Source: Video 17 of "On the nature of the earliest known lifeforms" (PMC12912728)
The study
The authors turned a Gram-positive bacterium, Exiguobacterium strain Molly, into wall-less protoplasts (called EM-P). They grow them in half-strength tryptic soy broth with 7% Dead Sea Salt at 30 °C, follow their growth, reproduction and breakdown by microscopy, and compare their shapes with published images of Archaean microfossils.

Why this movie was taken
It is part of the description of what is present in EM-P cultures as cells reproduce and break down. It shows live, untreated EM-P material in one greyscale panel with no visible labels or clock. The caption calls the subject cell debris of EM-P cells; "daughter cells" is the paper's name for the tiny cells produced by EM-P. No stain is mentioned, and the image looks like phase contrast, though the caption does not say so. Culture age, frame interval and total duration are not given. The caption gives a 5 µm scale bar, but none is visible in the first and last frames. Many frames are repeats (about 131 distinct of 488).

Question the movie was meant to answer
What does the debris look like, where are the tiny cells relative to it, and does anything in or around it move or change during the recording?

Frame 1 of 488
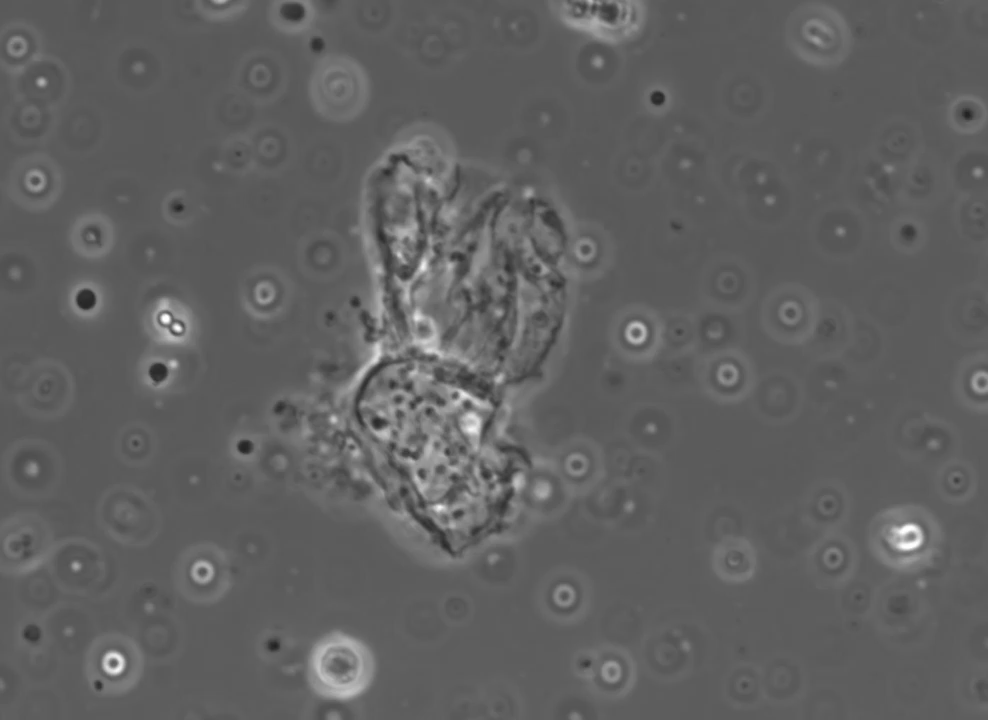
EM-P cells are bacteria stripped of their peptidoglycan wall, so only a membrane holds each cell together. In wall-less bacteria generally, shape follows from membrane area, internal volume, osmotic balance and mechanical disturbance, rather than from a wall-guided division machine. Such cells can form internal vesicles or daughters, which escape when the parent envelope opens. This recording asks what remains afterwards, and whether the tiny cells in or around the remains move.

The central body looks like a spent envelope. Its upper part has collapsed into creased, elongated lobes, as slack membrane would after losing its contents and turgor. The lower part still forms a pouch with a sharp border, enclosing many small dense granules that could be daughter cells or condensed cytoplasm. Loose granular material lies against the pouch's flank, probably leaked contents, though no rupture is visible.

Tiny round bodies surround the debris, many of them out of focus and so apparently suspended at different depths. Some are compact and phase-dense, consistent with cytoplasm-filled daughter cells; brighter ones may be vesicles or cells lying off the focal plane. Two touching refractile bodies beside the debris could be dividing or merely stuck together. One frame cannot show whether anything is alive, swimming or just jostling thermally.

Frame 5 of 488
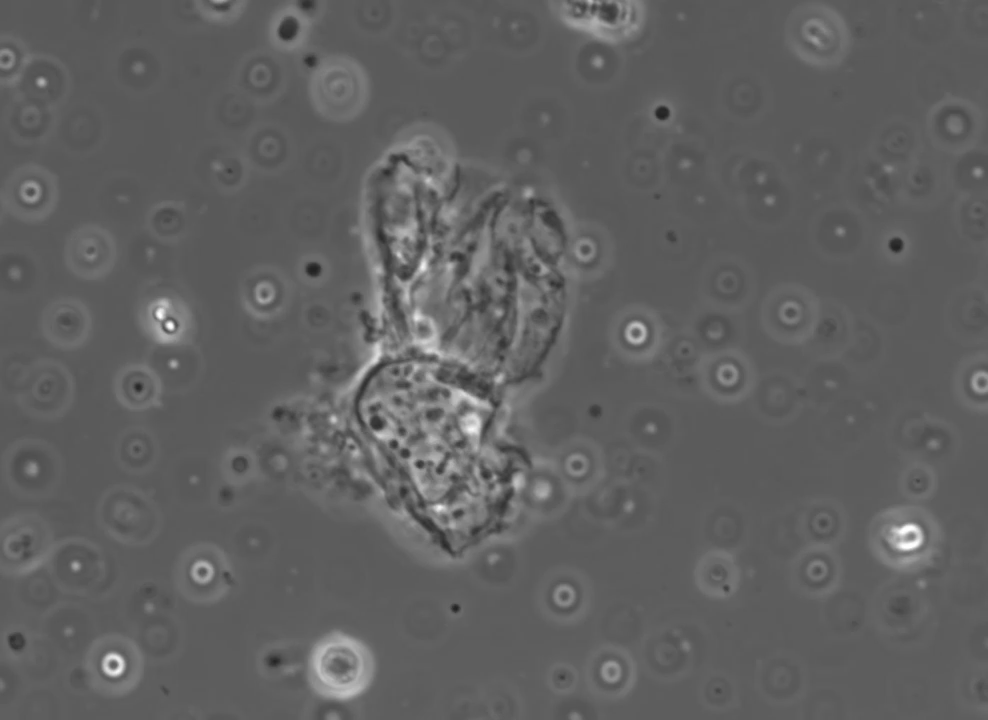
The free tiny bodies around the debris are drifting with the fluid and jostling, while the spent envelope stays put. Many compact phase-dense bodies have shifted roughly the same way, along the debris from the lobes toward the pouch. That shared direction fits a slow flow with Brownian motion on top better than independent swimming. Several have also moved in or out of focus while the debris stayed sharp, so they are changing depth in the liquid.

Many of the ringed, refractile bodies have not moved, so I would correct my earlier note: some of the out-of-focus ones are probably stuck to a surface rather than suspended. The refractile pair has tilted but remains joined, with no sign of dividing.

In the upper and middle pouch, the dense granules have rearranged within an unchanged border. They are therefore loose in fluid there, and the envelope still confines them. Toward the pouch's pointed tip, by contrast, the granular material is unchanged, so that end is probably collapsed or gelled like the lobes and only part of the pouch is a fluid compartment. Thermal motion could explain the rearrangement; it does not show the granules are living daughter cells.

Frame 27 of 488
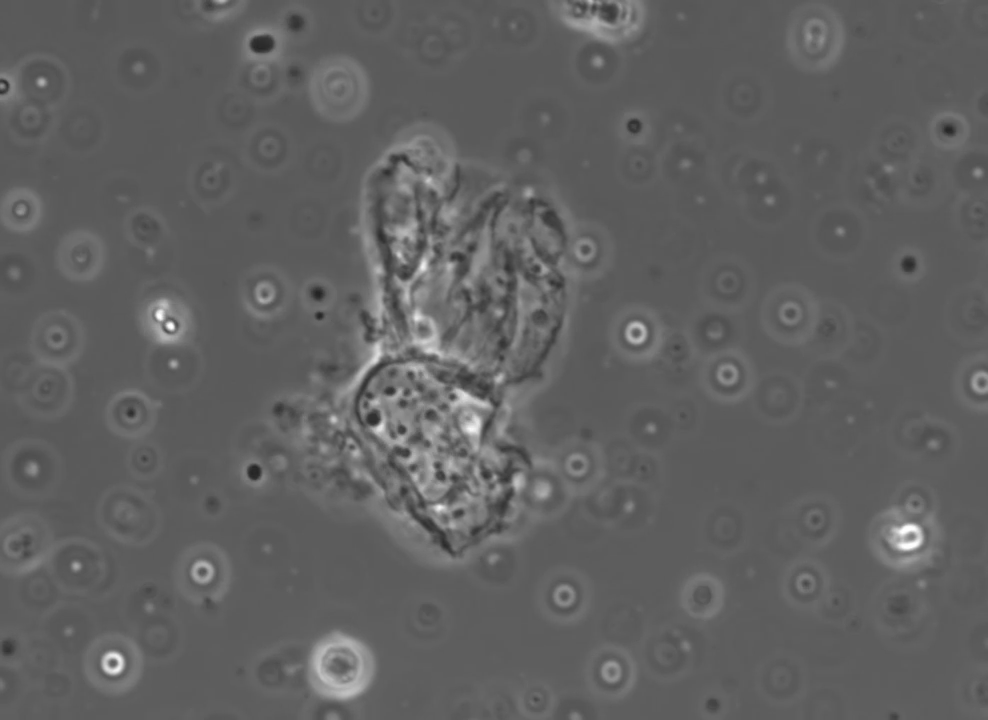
The tiny bodies around the spent envelope are still being carried passively, and no release from the debris is visible. Most mobile ones again shift along the lobe-to-pouch axis, but their sideways steps differ, as expected from slow flow plus Brownian motion. An elongated dense body near the lobes tumbles as it drifts; it could be a dividing or adhering pair.

Two appearances could be mistaken for births. A dense body sharpens beside the granular spill, but it was already there out of focus, so it changed depth rather than escaped. A smaller body appears near a larger one across a clear gap, then closes in, which argues against budding.

Several drifting bodies are ringed while others stay fixed, so the out-of-focus population is mixed: some suspended, some probably attached.

Inside the pouch, small granules keep rearranging while the largest barely leaves the envelope's edge. It may be tethered there, or simply diffuse more slowly. The boundary still holds them in.

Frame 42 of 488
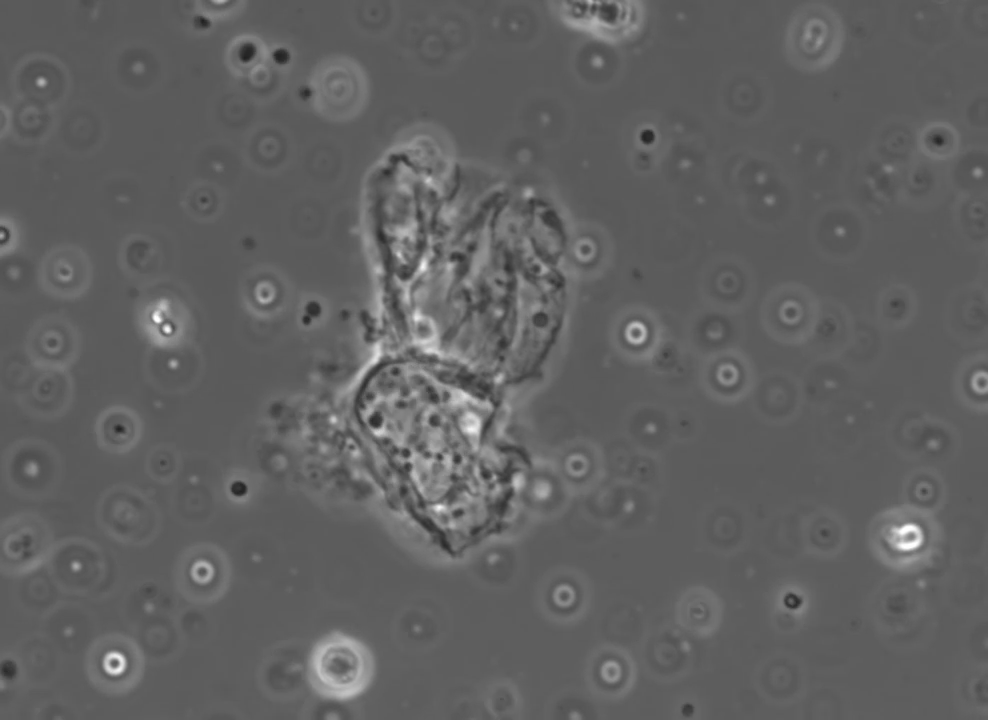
The tiny bodies around the spent envelope still behave as passive particles. Most mobile ones continue slowly from the lobe end toward the pouch end, with uneven sideways steps, and none is seen leaving the debris.

One ringed body beyond the pouch becomes a sharp, dense body as it drifts, and another near the granular spill switches from dark-centred to bright-centred and back. Rapid reversals like these fit small cells bobbing through the focal plane, not a change in their contents, so I would correct my first note: a bright centre alone does not suggest a vesicle.

The small body beside the lobes now touches its larger neighbour, having stayed close while shifting around it. That favours adhesion or a fine tether over a chance pass, but it does not establish budding.

The lobes hold their folds. Inside the pouch, small granules still reshuffle while the largest stays at the edge, making tethering there more plausible.

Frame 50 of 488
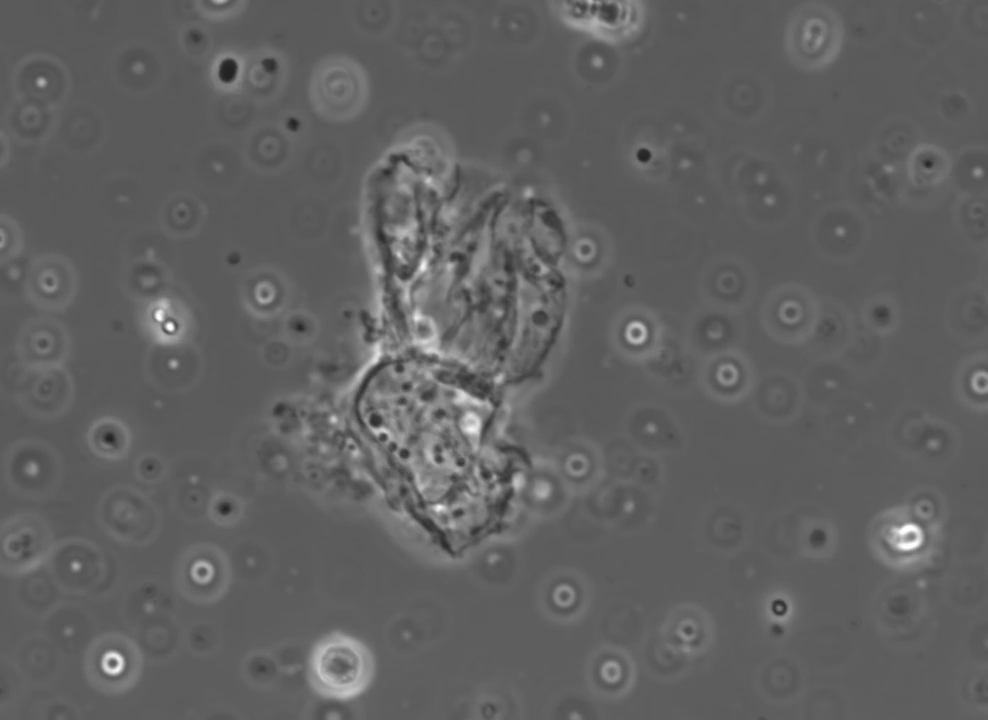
The small body beside the lobes has come away from its larger neighbour, so I would withdraw my leaning toward adhesion or a tether. A gap opened first, then both bodies blurred as they left focus, with a faint ringed spot, probably the smaller one, lying farther off. Two particles diffusing near each other explain this more simply than budding or a completed division.

The other mobile bodies still drift from the lobe end toward the pouch end, with a sideways component away from the pouch's spill-covered flank, while attached ringed bodies hold their places. Another small dense body now shows up just below a drifting one, well away from the debris. It was not distinct there before and probably rose into focus, though its origin is unseen.

Inside the pouch, several granules now lie along the margin beside the largest, which has stayed put. The unchanged envelope still confines them, and thermal motion remains sufficient to explain the reshuffling.

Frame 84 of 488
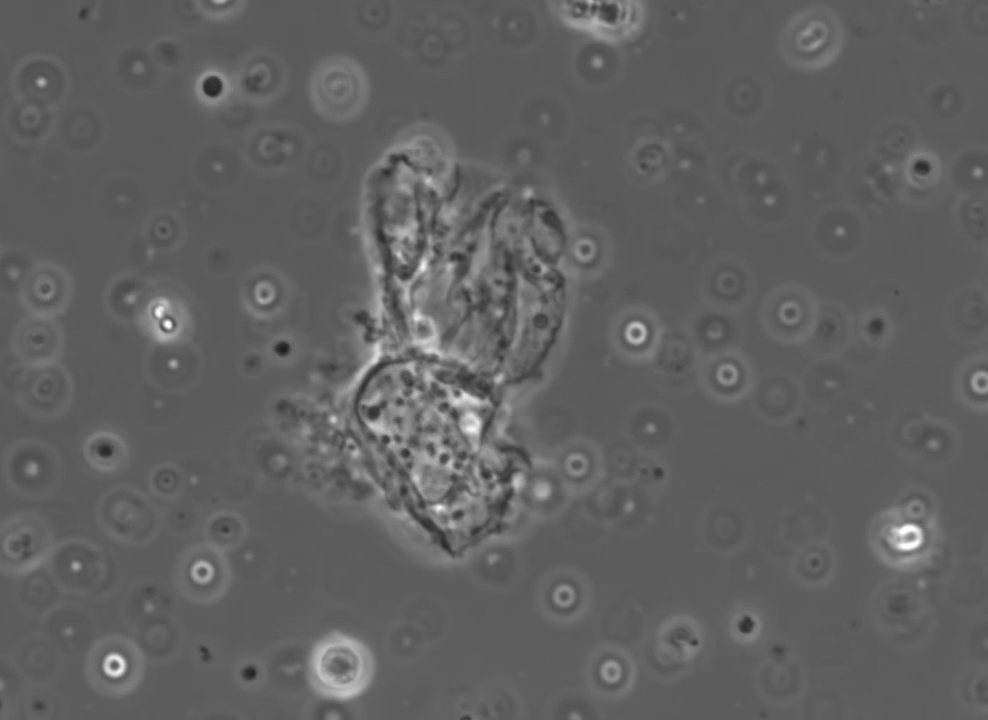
The pouch still works as a closed compartment with loose contents. The row of granules beside the largest one has broken up, and many small dense granules now lie in focus across the middle of the pouch. They were most likely redistributed by diffusion, in depth as well as sideways, so this is not evidence of multiplication. The largest granule has blurred and shifted only slightly along the margin, so it has some freedom but remains at the edge.

Outside, the same slow drift carries the mobile bodies, while the folded lobes stay still. A large dense body near the lobes goes from oval to round with intermediate tilts, which fits an elongated cell turning end-on better than one rounding up.

A ringed body farther off holds its place while the two-part structure inside its halo turns. It may be a loosely attached doublet or two bodies inside a vesicle. The refractile pair stays joined. Beyond the pouch and well clear of it, a faint drifting body comes into focus as a single speck, lengthens, and by the end shows as two joined beads. A doublet turning side-on would look like this, so it is not a division caught in the act; it was already drifting free, so it was not released here either.

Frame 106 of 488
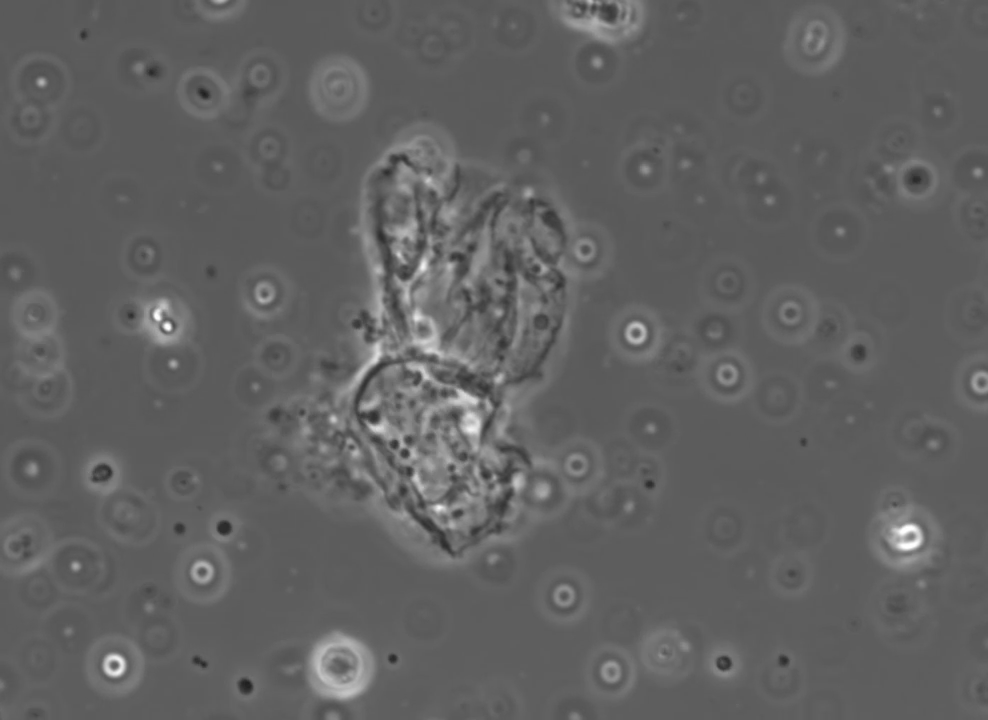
The drifting bodies keep moving passively, but one free body to the side of the pouch's granular spill now shows more structure. As it comes into focus, its round, dense profile gains a short pointed projection. The projection then becomes indistinct and a dark rim with a paler centre appears. A cell with a small bud or attached particle, turning and changing depth, could look like this; so could a small vesicle with uneven contents. No piece is seen to separate, so this is not evidence of division.

The tiny two-beaded body beyond the pouch tumbles through many orientations as one unit, and the beads stay about the same distance apart whenever they lie side-on. They are therefore firmly joined, as adhering daughters or an unfinished division would be, but they do not separate.

Nearby, a dense body beside the spill fades into a ring while two others farther along sharpen where blurred spots already lay. These are changes in depth, not deaths or births.

Fewer granules are now sharp across the middle of the pouch, although its border is unchanged and no escape is visible. The earlier abundance there was therefore probably loose granules passing through focus. The largest granule remains at the margin, and the refractile pair remains joined.

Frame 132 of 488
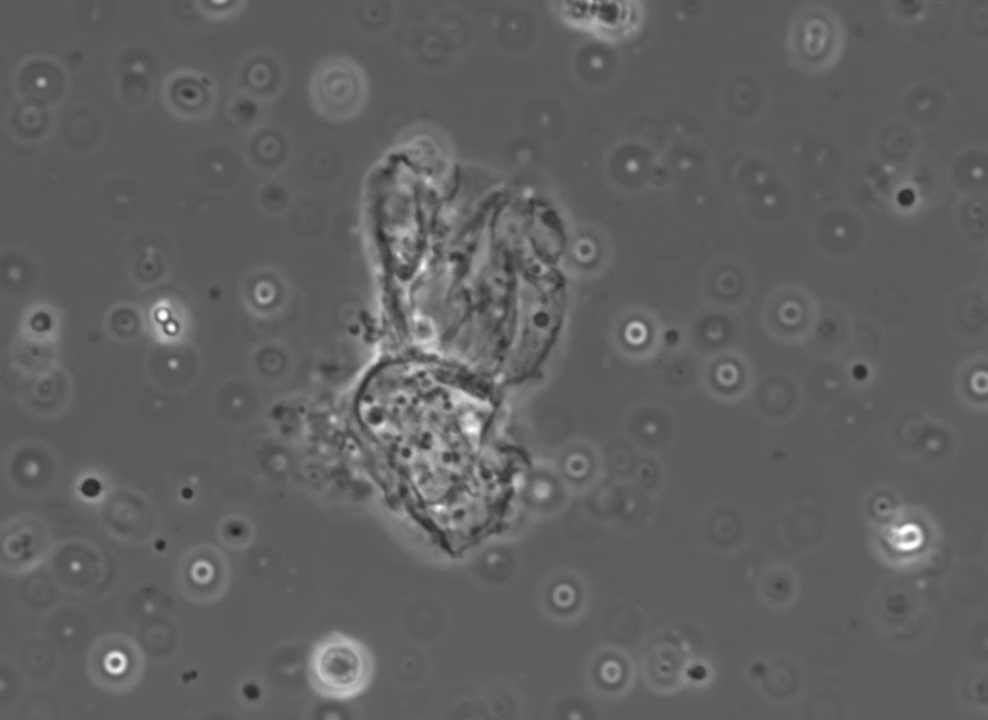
The free bodies are still drifting passively toward the pouch end, and the body beside the granular spill now looks like a compact cell rather than a vesicle. Its pale centre darkens until the whole profile is uniformly dense, so I would drop the uneven-vesicle option from my last note: the dark rim was probably a focus effect. Its outline is briefly angular, but no piece comes off. Nearby, a ringed body sharpens into a small dense one while its neighbour fades into a ring. Such opposite changes side by side mean that individual bodies are changing depth.

Many granules are again sharp across the middle of the pouch. This return, within an unchanged border, supports reversible mixing over multiplication; the largest granule remains at the margin.

One folded lobe holds a round granule that sharpens in place while the surrounding folds do not change. The lobe therefore probably retains some contents, with slight freedom in depth, so it is not completely emptied. The refractile pair remains joined.

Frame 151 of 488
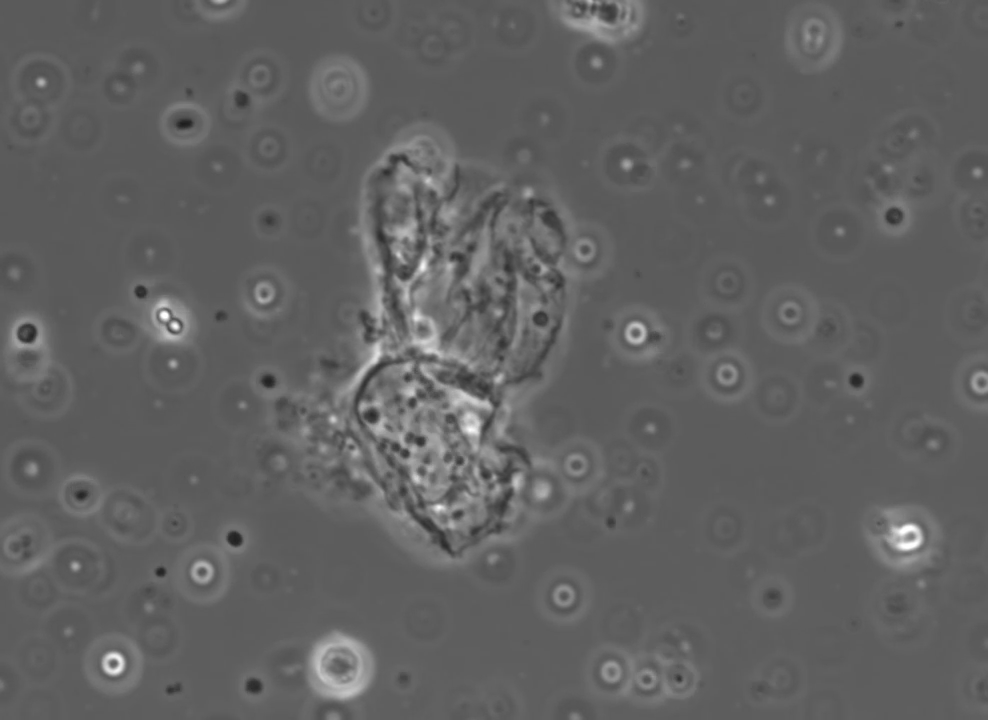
The tiny free bodies are still bobbing through different depths as they drift toward the pouch end. A compact dense body appears beside the refractile pair and another beside the granular spill, but each develops where a faint ringed body already lay, so neither is newborn or freshly released. Beyond the pouch, a dense body turns into a ring, leaving two ringed bodies near each other. This is again better explained by focus than by division.

The closest thing to budding is at the elongated cell near the lobes. A tiny dense speck lies within its halo at first, slips to the halo's edge, and is clear of it by the end, while the cell turns crosswise and stays in one piece. The speck could have been shed. It could equally be a drifter that crossed the halo, because a similar speck was loose a short way off before this one appeared, and no neck is visible.

Farther from the debris, two overlapping bodies exchange prominence: the upper blurs as the lower darkens, then the upper sharpens and the lower fades. They could be a loosely joined pair rocking in depth or independent neighbours.

The refractile pair tilts without separating. Pouch granules reshuffle within an unchanged border, the largest still at the margin. One small granule at the debris edge near the lobes is no longer visible, but its departure was not traced.

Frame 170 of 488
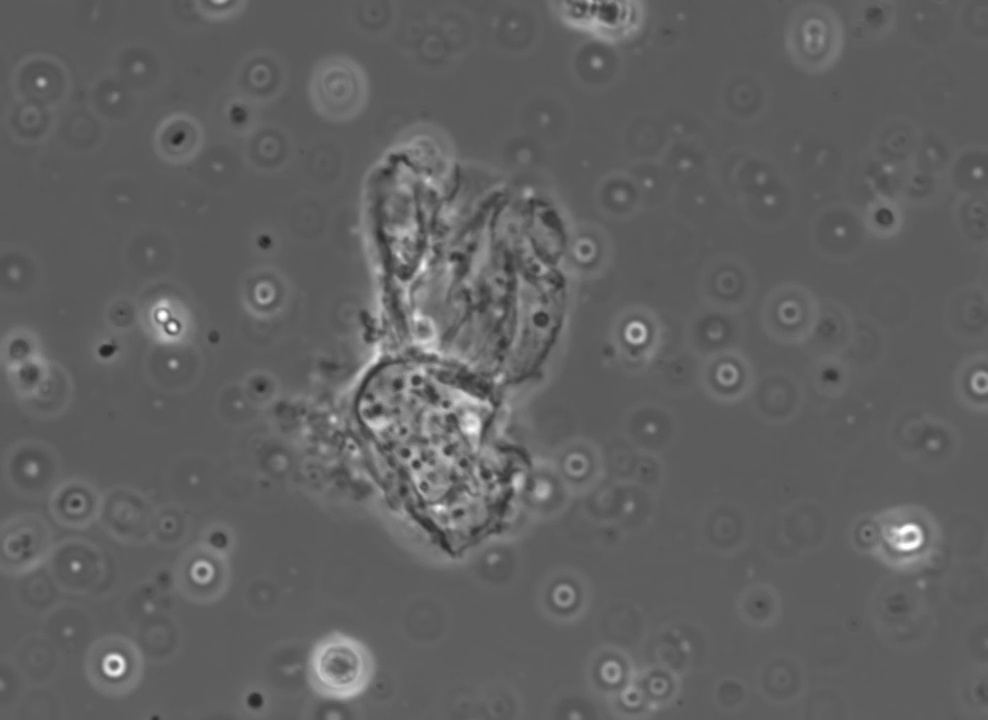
The free bodies are still drifting passively and changing depth, and the clearest example is beside the refractile pair. There, the dense body fades while its faint ringed neighbour darkens into a sharp profile, so focus passes from one to the other and no new cell forms. The newly sharp body briefly shows a small knob, and later a short point on another side. It is probably a cell turning with a bud or adhering particle, though nothing separates. A large dense body farther out blurs quickly into a ring, and the elongated cell near the lobes tilts but stays in one piece.

A ringed body now stands clear of a bright refractile cell. It was already overlapping that cell's halo and moved with the general drift, so overlap explains this better than shedding.

Inside the unchanged pouch, more small granules are sharp, while the largest loses its crisp profile at the margin. Reversible mixing through depth still suffices. The refractile pair remains joined.

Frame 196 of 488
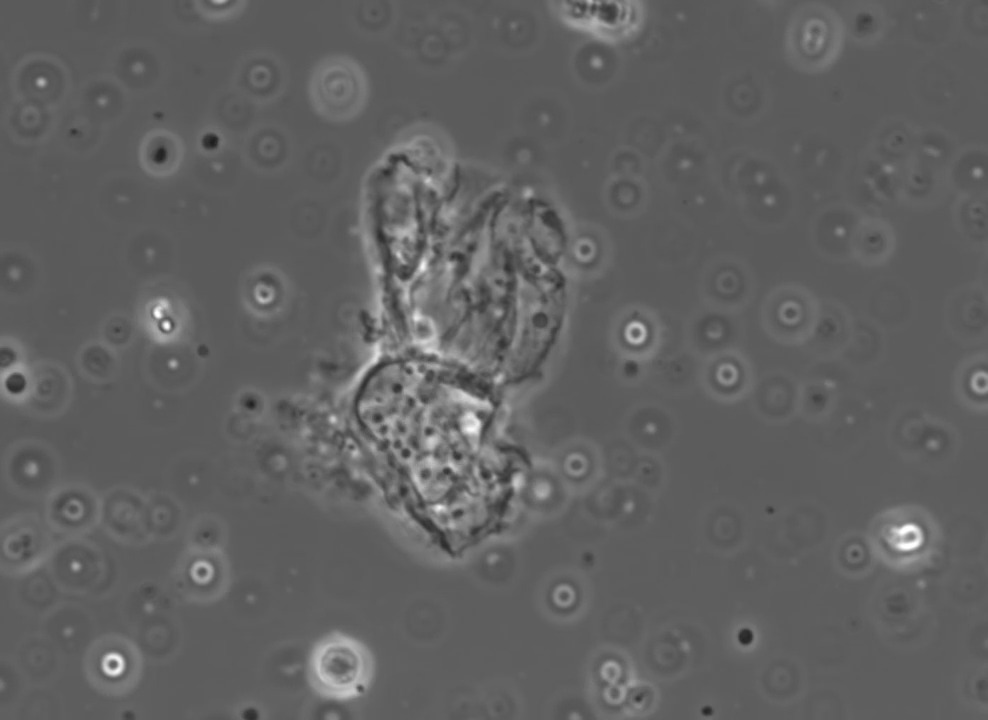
The free bodies keep drifting and bobbing in depth, and several close encounters now resolve as chance passes. The knobbed cell beside the refractile pair turns and then dims into a faint ring, so it leaves focus without being seen to shed a bud. A small dense body near the lobes blurs as it drifts onto an attached ringed cell, which stays put; the two overlap rather than fuse. The ringed body beside the bright refractile cell has moved farther along the drift, supporting my reading of overlap, not shedding.

Two very small dense specks lie near the elongated cell. One drifts in from farther away. The other is the speck that earlier lay within this cell's halo: it has dimmed and sharpened again while keeping a similar clear gap as both drift. Shared flow could hold them together this long, though a fine tether is not excluded, so its parentage stays open. They may be smaller daughter cells or fragments.

The refractile pair stays joined, though its upper member loses its crisp round profile, probably by rocking out of focus. Pouch granules reshuffle inside the unchanged envelope, with no escape visible.

